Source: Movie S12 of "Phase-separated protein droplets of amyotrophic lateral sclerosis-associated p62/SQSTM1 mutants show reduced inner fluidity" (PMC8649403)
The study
P62 gathers with ubiquitinated proteins into micrometre-sized cytoplasmic bodies, which the authors call droplets. They compare wild-type p62 with missense mutants, most of them linked to amyotrophic lateral sclerosis, frontotemporal degeneration or Paget's disease of bone, testing partner binding, NRF2 activation, autophagic turnover and the properties of the bodies.

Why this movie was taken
It belongs to a set (S11-S20) of fluorescence recovery after photobleaching recordings, one per p62 version; this one is the mutant D336N, altered in or near the LC3-interacting region. Huh-1 human cells were transfected with the GFP-tagged mutant for 24 h. The grey signal is GFP-p62 D336N, and one p62-positive body is shown in close-up. In these experiments the central portion of a body about 1.6-1.9 µm across was bleached with a 488 nm laser. Single panel; printed clock 0 to 20 min; scale bar 1 µm. Whether the 0 min frame precedes the bleach is not stated.

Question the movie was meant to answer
After bleaching part of the body, does GFP signal return there, how fast and how completely?

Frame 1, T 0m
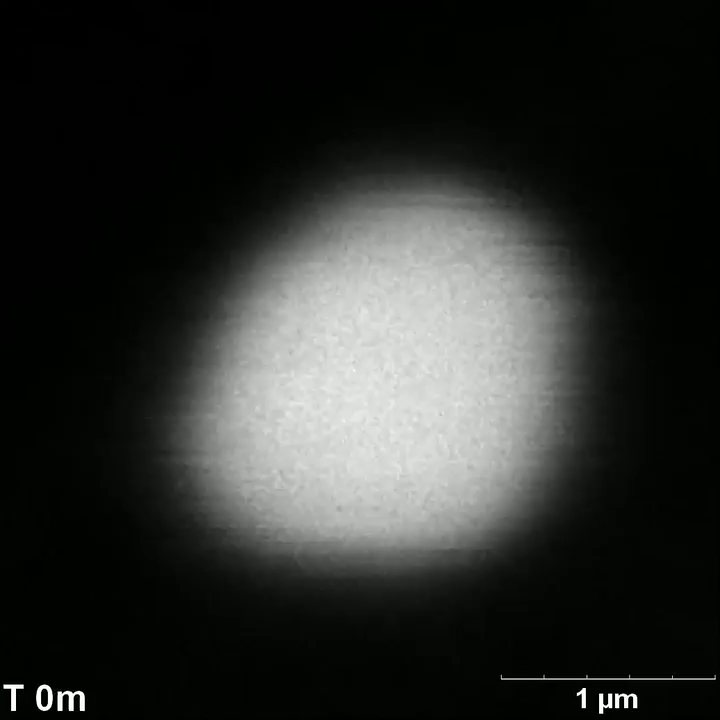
The cell has gathered GFP-p62 D336N into a dense cytoplasmic body. From other work, p62 builds such bodies by chaining itself into filaments through its PB1 domain, while its UBA domain binds ubiquitin chains on cargo and crosslinks the filaments into a condensate. The LC3-interacting region then tethers the body to the forming autophagosome membrane, and the neighbouring KEAP1-binding segment links it to NRF2 control. D336N changes one of the acidic residues just before the core LC3-binding motif, so it might weaken LC3 contact, while the PB1 and UBA domains that hold the body together are left intact.

Bleaching the centre destroys fluorescence but should leave the protein in place, so signal returns only if unbleached p62 moves in from the surrounding rim or the cytosol. Fast, full return would mean mobile molecules; a lasting dark centre would mean a gel-like network.

At 0 min the body is intact, rounded but slightly elongated, and roughly 1.9 µm across, with GFP-p62 filling it evenly and little visible in the surrounding cytosol. No central depletion is present, so this is probably the pre-bleach state, although the flat, bright signal could mask modest internal differences. The smooth outline fits a condensate, but shape alone cannot establish fluidity.

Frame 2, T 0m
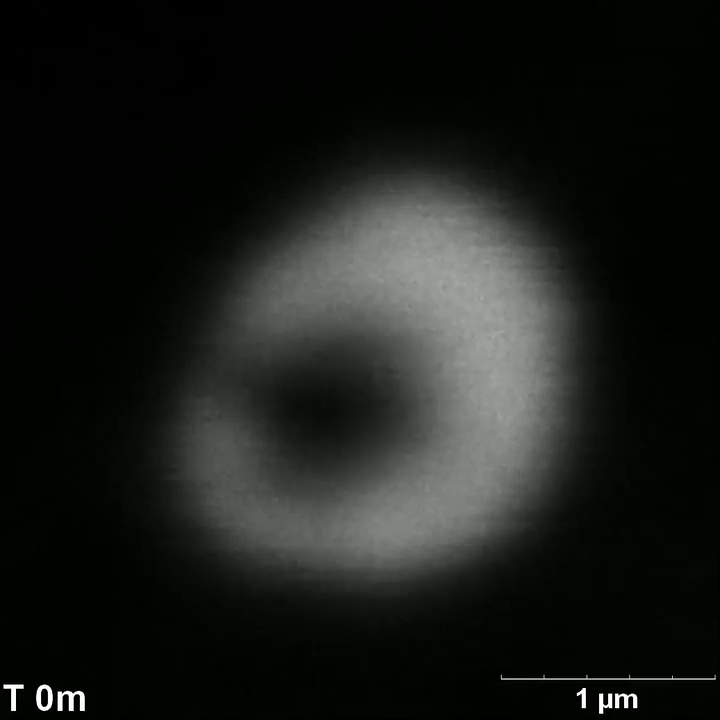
The laser has switched off the GFP on p62 D336N in the body's interior, which confirms that the previous frame was pre-bleach. The dark zone is roughly 0.7-0.8 µm wide and off-centre, so the surviving fluorescent rim is thick on one side and thin, almost breached, on the other. The body keeps its outline, so its scaffold probably stayed in place with bleached molecules still inside.

The remaining rim has also dimmed by about a third, most likely because bleaching light spread beyond the target, and the body's summed signal in this plane falls to about half. Mobile p62 passing through the beam could contribute, but the steep bright-to-dark gradient argues against rapid mixing across the whole body. The clock still reads 0 min, so the exact delay since the bleach is unknown and slower exchange remains possible.

With this much GFP destroyed, mixing within the body would even it out but could not restore the original brightness; that would need fluorescent p62 from outside. Recovery of the centre is therefore better judged by whether it converges with the rim.

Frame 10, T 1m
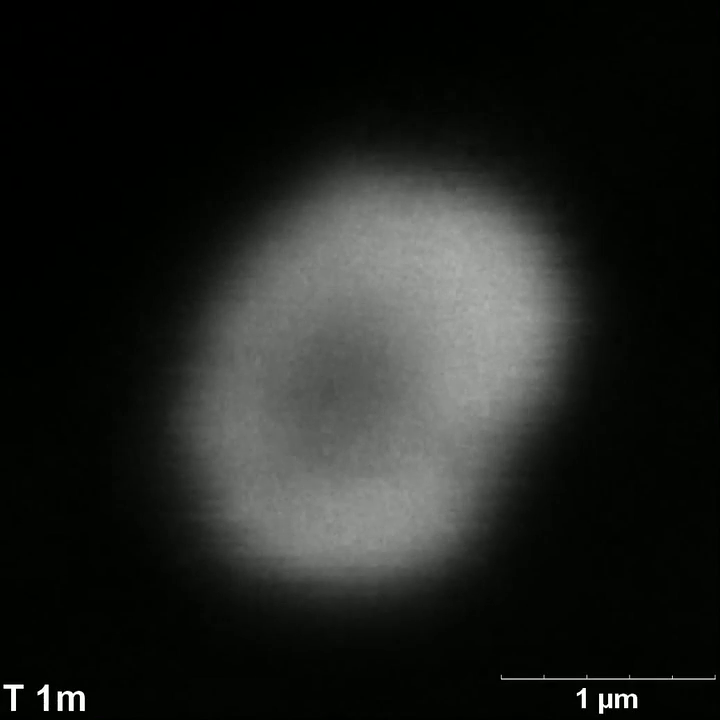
GFP-p62 D336N is moving back into the bleached interior, so much of the mutant protein is mobile within the body. Over about a minute the centre rises from near black to roughly half the rim's brightness, quickly at first and then more slowly. The nearly breached thin side refills first, and the dark zone's edge softens as it shrinks, as expected if unbleached molecules diffuse in from the rim. The rim does not dim noticeably in exchange, so p62 arriving from the cytosol or from out-of-focus parts of the body may also contribute.

A freely diffusing protein would cross this distance in well under a second. The slower refilling suggests that p62 repeatedly binds and releases its partners, probably through PB1 and ubiquitin contacts.

The body's outline now dents inward on one flank, which suggests that it is deformable, though rotation or movement during the scan could give the same shape. The remaining dark centre may be slow exchange or an immobile fraction.

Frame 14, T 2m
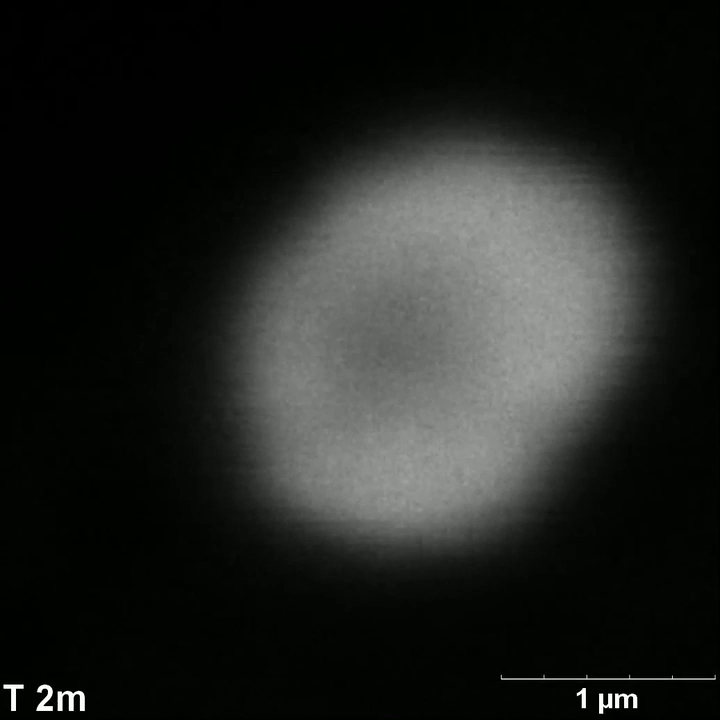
GFP-p62 D336N keeps mixing within the body, now more slowly: the centre climbs from about half to roughly two-thirds of the rim's brightness, and the dark zone fades into a shallow, diffuse dip. The thick side of the rim, the brightest part at 1 min, dims by about 6% as the centre gains, as redistribution inside the body would cause. Redistribution within this plane is not enough, however, because the body's summed signal still rises by roughly 5%. Fluorescent p62 is therefore probably also arriving from above or below the focal plane or from the cytosol, although a focus shift could change both readings.

The slowing is expected as the gradient driving diffusion flattens, so it does not yet demonstrate an immobile fraction. Some p62 may still be held longer, probably by multiple PB1 and ubiquitin contacts.

The dent in the flank has become shallower, which could be surface tension rounding up a liquid-like body, or a slight rotation. The whole body has also shifted by about 0.3 µm without breaking up, through movement in the cytoplasm or sample drift.

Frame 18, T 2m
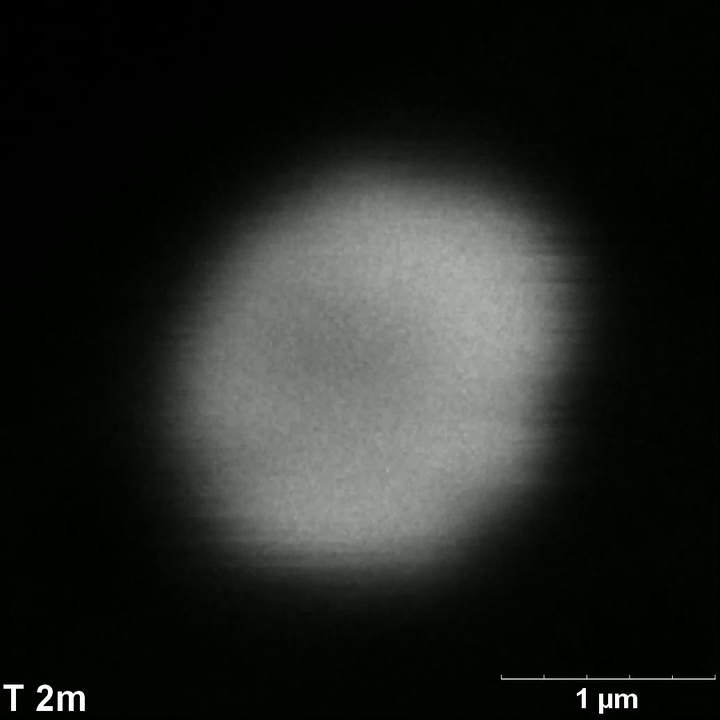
GFP-p62 D336N keeps evening out within the body: less than a minute on, with the clock still at 2 min, the centre has risen from about two-thirds to roughly three-quarters or more of the rim's brightness. The remaining dip is broad, without a sharp border, which fits p62 still diffusing down a weakening gradient better than a sharply bounded immobile core. Slowly exchanging molecules could still be mixed in.

The rim brightens by several per cent as the centre gains, so it is not simply losing p62 to the centre. p62 entering from above or below the focal plane or from the cytosol would explain this, and a small focus change could add to it.

The body has moved a further 0.3 µm or so as one unit, and its edges are ragged probably because it moved during the scan. Its slightly rounder outline is therefore poor evidence for surface tension.

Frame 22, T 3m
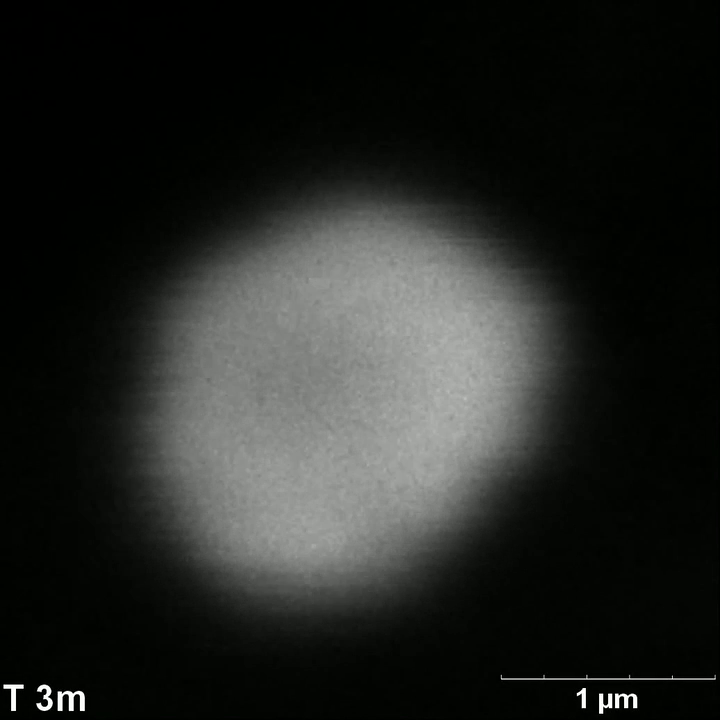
GFP-p62 D336N has nearly evened out across the body: the centre has risen from about three-quarters to roughly 80-85% of the brightest rim, a smaller gain than in the earlier intervals. What remains is a faint, borderless dip plus a mild slope, with the originally thick side of the rim still slightly brighter than the opposite side. Diffusive mixing should leave this pattern, because a gradient spanning the whole body takes longest to erase. No sharply bounded immobile core is evident, but p62 held longer in PB1- or ubiquitin-linked clusters could also slow this last phase.

The rim shows no clear dimming as the centre gains, so the source of the incoming p62 is still unresolved.

The body moves another 0.2 µm or so, carrying the dip with it, so the bleached region travels with the scaffold. One flank stays flattened, so this interval gives no clear sign of rounding by surface tension.

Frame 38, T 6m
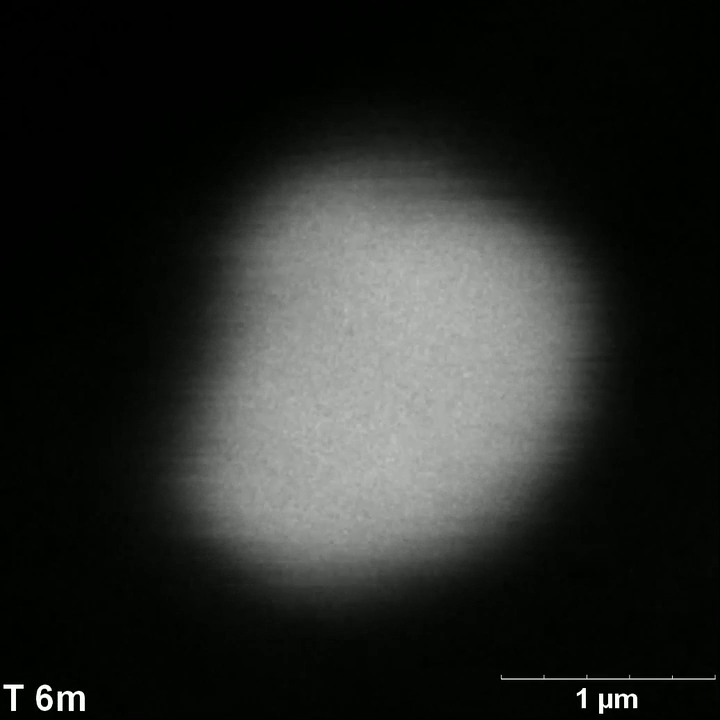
GFP-p62 D336N has now mixed through the bleached interior. The dip is still faintly visible at about 4 min, is barely detectable by 5 min and is gone at 6 min, when the centre matches the rim. Almost all the p62 therefore seems able to exchange within minutes, with no distinct immobile core. A small, evenly spread immobile fraction could still go unnoticed.

The rim has not dimmed, and the whole body is about 15% brighter than at 3 min. Its summed signal in this plane has climbed from about half the pre-bleach value just after the bleach to nearly 90%, so mixing within this plane cannot be the only source. p62 probably also entered from parts of the body outside the focal plane and from the cytosol, though tilting or a focus change could raise the signal too.

The body also changes outline: one flank develops a notch between 4 and 5 min that later fills out, while the opposite flank flattens. This fits a soft body pushed by its surroundings, but rotation could look similar. A small, faint p62 body drifts in and out at the edge of the view, staying about half a micrometre or more away, so the two never meet.

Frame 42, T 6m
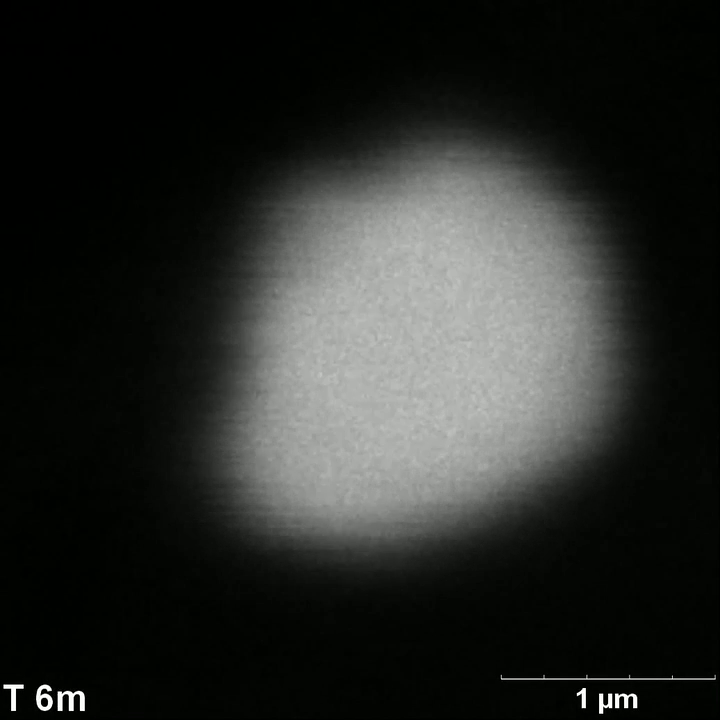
GFP-p62 D336N stays evenly mixed: less than a minute on, with the clock still at 6 min, no dip or brighter rim returns anywhere in the body. Exchange should be continuing, but with bleached and fluorescent molecules now intermingled it no longer produces a visible change. The interior is at most slightly brighter, too little to separate p62 arriving from the cytosol from a small change in focus.

The outline is less settled than the interior. The body first looks rounder, then becomes angular again, with a shallow indentation on one flank and a flatter opposite side, while shifting by about 0.2 µm. Surface tension alone would round it steadily, so the surrounding cytoplasm is probably pushing on a soft body, although tumbling of an irregular body or movement during the scan could look the same. The recovery therefore shows that p62 molecules are mobile, while this shape change does not show how fluid the whole body is.

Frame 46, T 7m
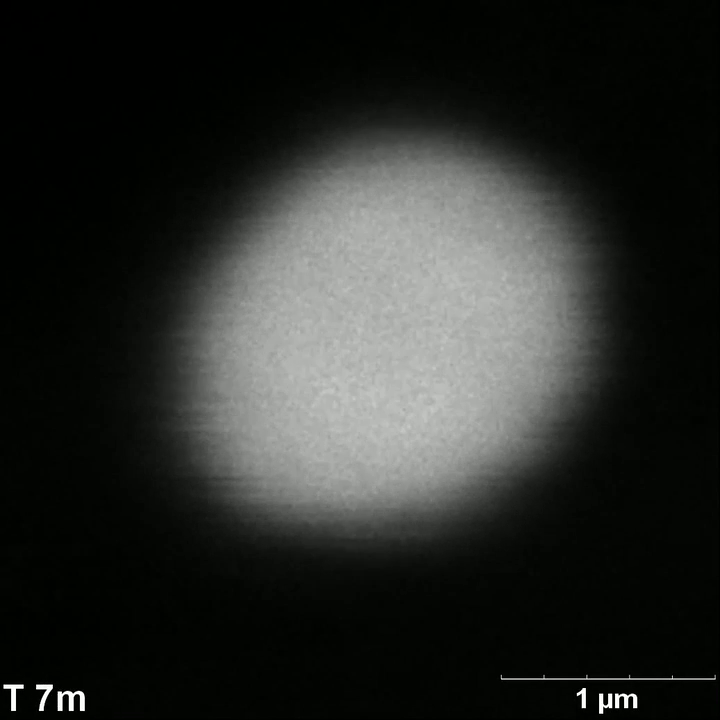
The p62 D336N body relaxes back to a smooth oval while its GFP signal stays evenly mixed. The indented flank first straightens and then bulges gently outward, and the flattened opposite side becomes more curved, all within about a minute. This is what surface tension would do to a soft condensate once the surrounding cytoplasm stops pushing on it. An elastic gel could also spring back, and an irregular body turning over could present a rounder profile, so the smoothing supports deformability more than it proves liquid flow. The body is still slightly elongated and has moved about 0.15 µm.

The interior shows no dip, bright rim or clear gain in brightness, and it stands at a little over 80% of its pre-bleach level. Internal mixing is therefore essentially finished, but a flat stretch this short cannot show whether fluorescent p62 has stopped arriving from the cytosol. A level below pre-bleach need not mean that p62 is immobile, because the bleach destroyed much of the body's GFP.

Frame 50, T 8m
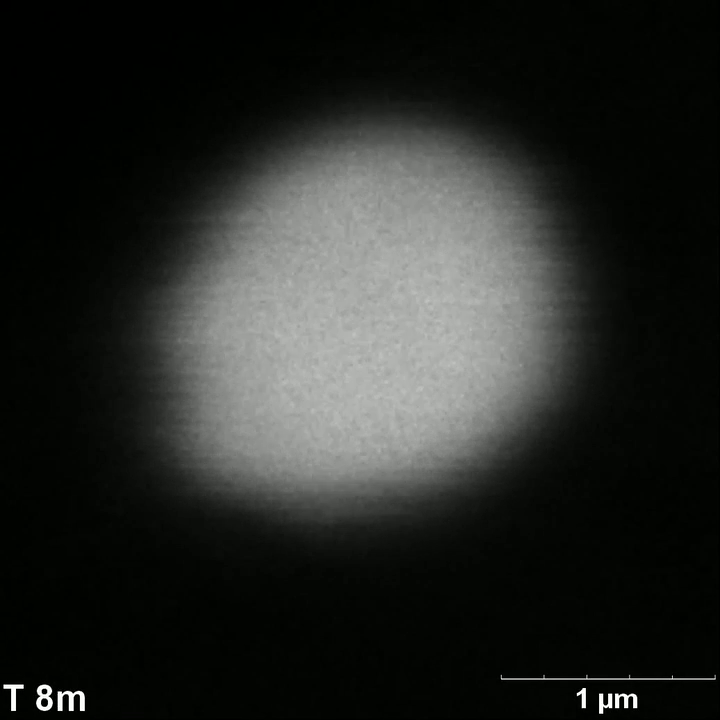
GFP-p62 D336N stays evenly mixed, and the signal neither gains nor loses clearly over about a minute. This second flat interval could mean that recovery has levelled off at about 80% of the pre-bleach interior, but two minutes is short, and a slow supply of fluorescent p62 could be hidden by small tilts or focus changes, or offset by imaging bleaching. Exchange within the body is probably continuing unseen.

The body does not keep rounding. The flank that had bulged outward flattens again, with at most a faint indentation, and the opposite side also becomes straighter as the whole body moves about 0.1 µm. The smooth oval at 7 min was therefore a passing shape, which weakens my suggestion that surface tension was relaxing the body. Small, reversible changes like these fit a soft body jostled by the cytoplasm or an irregular one rocking through the focal plane.

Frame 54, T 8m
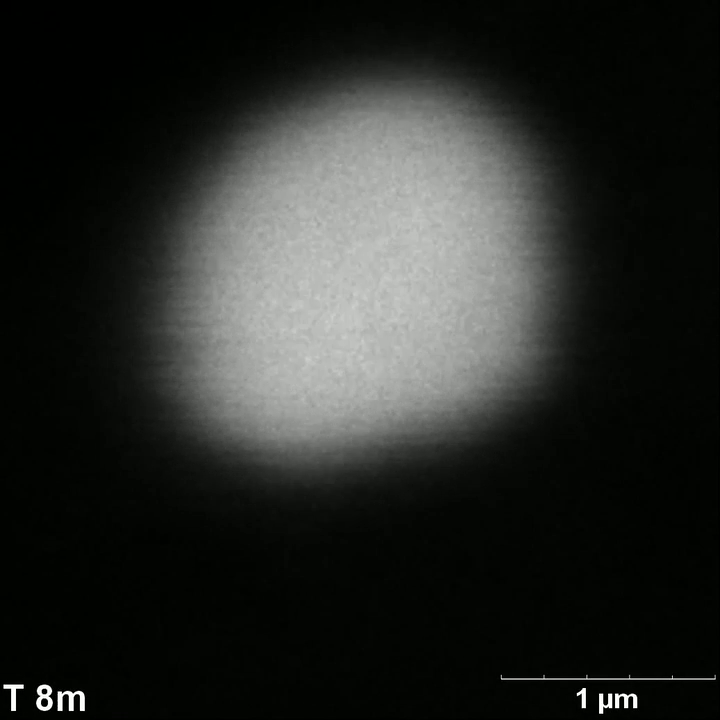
GFP-p62 D336N remains evenly mixed, with no dip or bright rim reappearing as the whole body moves about 0.2 µm in under a minute. The motion carries the body along as one unit, probably through cytoplasmic flow, transport or sample drift.

The interior brightens slightly, in small steps, while the body looks a little narrower. A small turn or focus change that places more of the body in the optical section would explain both. Fresh p62 arriving from the cytosol could add signal too, but it would not by itself narrow the body, so this is weak evidence against the plateau.

The outline keeps fluctuating: the flank that had flattened bulges outward again, while the opposite side becomes straight to slightly concave. This reversal again argues against steady rounding by surface tension and fits a soft body being pushed, or an irregular one turning. Molecular mixing stays well supported, but whole-body fluidity is still untested.

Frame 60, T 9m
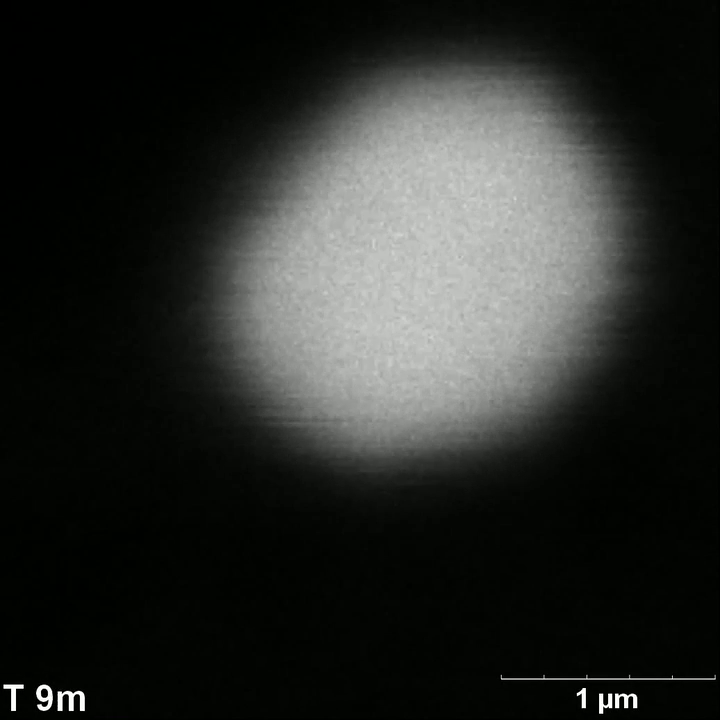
The p62 D336N body is being jostled as a unit while its GFP signal stays evenly mixed. Over about a minute it shifts by a little over 0.1 µm, returns, then moves sideways by roughly 0.3 µm, the largest step of the interval. This reversal fits confined movement in an active, crowded cytoplasm better than steady sample drift, although cell movement or stage jitter remains possible.

The body passes through a tapered profile to a smoother oval: the flank that was straight to slightly concave fills out, while the opposite one flattens. A soft body being pushed could do this, as could an irregular one turning, and streaked edges from motion during the scan limit how finely the outline can be read.

No bleached region reappears as the body moves, so the p62 redistribution has held. The interior is at most slightly brighter, too little to separate arriving p62 from a focus change.

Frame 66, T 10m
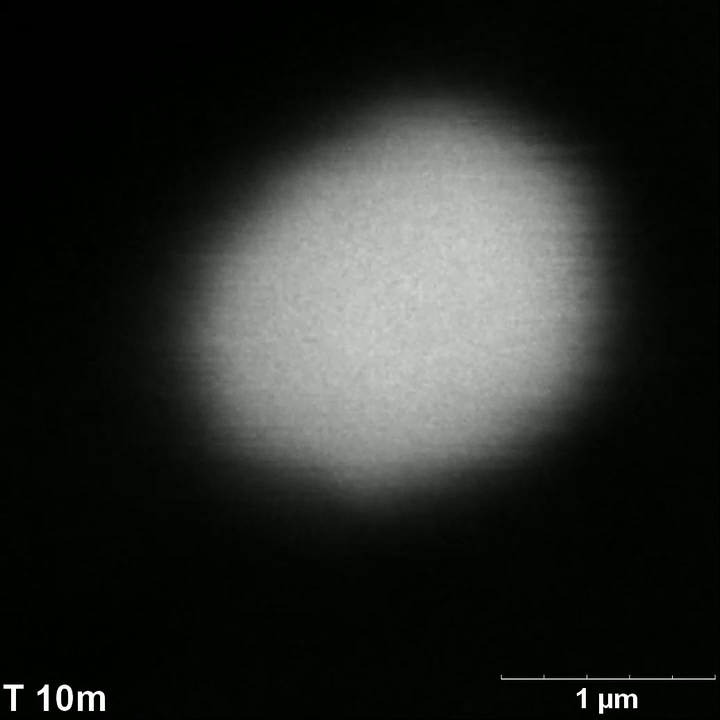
GFP-p62 D336N stays evenly mixed at about 10 min, and the interior is essentially as bright as it was a minute ago. The gains of the previous intervals have not been lost, however: the interior is now about 10% brighter than at 6 or 8 min. Those frames were already evenly mixed, so refilling of the bleached zone cannot explain the rise. It probably means that fluorescent p62 is still slowly entering from the cytosol, although tilting or a focus change could add to it.

The whole body moves about 0.2 µm, and its outline again fails to settle. It first becomes rounder, then turns angular, with one long flank straightening and the two ends of that profile becoming more pointed. The edge also fades more gradually at one end, which suggests that the body is tilting through the optical section, although a soft body pressed by its surroundings could look similar. Either way, p62 molecules mix within minutes, while the shape changes still say little about whether the body as a whole flows like a liquid.

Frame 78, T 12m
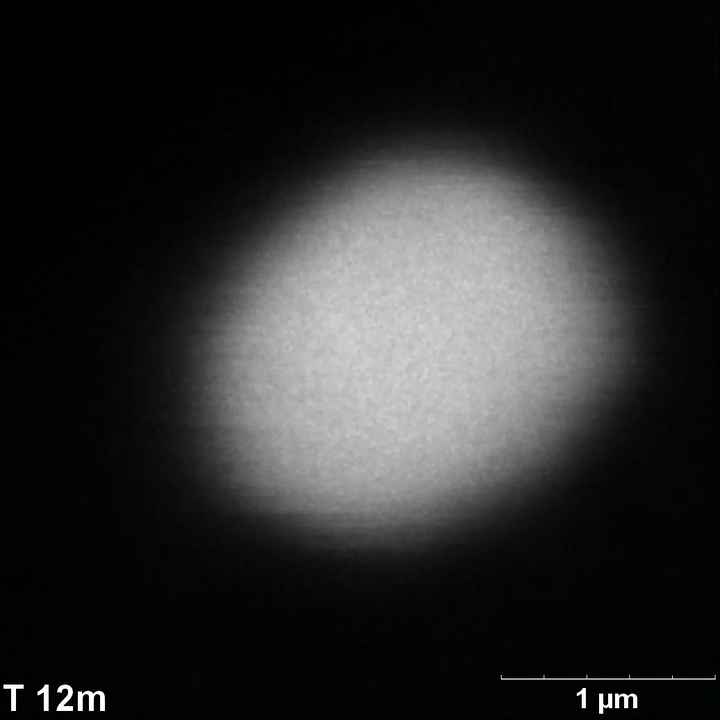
GFP-p62 D336N stays evenly distributed for another two minutes, with no bleached zone reappearing. The interior brightness dips briefly at 12 min and then returns to slightly above its 10 min value, so small tilts or focus changes can shift it by several per cent within a minute. Over the longer run it is about 13% above its 6 min level, which favours a slow net supply of fluorescent p62 from the cytosol outpacing any imaging bleaching.

The body ends about 0.2 µm from where it began, with most of the movement in the second half of the interval and partly back and forth, and its angular ends soften into a smoother oval. It stays elongated along roughly the same axis throughout, which makes free tumbling less likely, though slight rocking or pressure from the cytoplasm could still reshape the profile. Earlier smooth ovals did not last, so this one is not yet evidence of surface-tension rounding.

The body neither shrinks nor breaks up. That shows no clearance in this short window, but says nothing about whether D336N impairs LC3 binding, because LC3 and autophagosome membranes are not labelled.

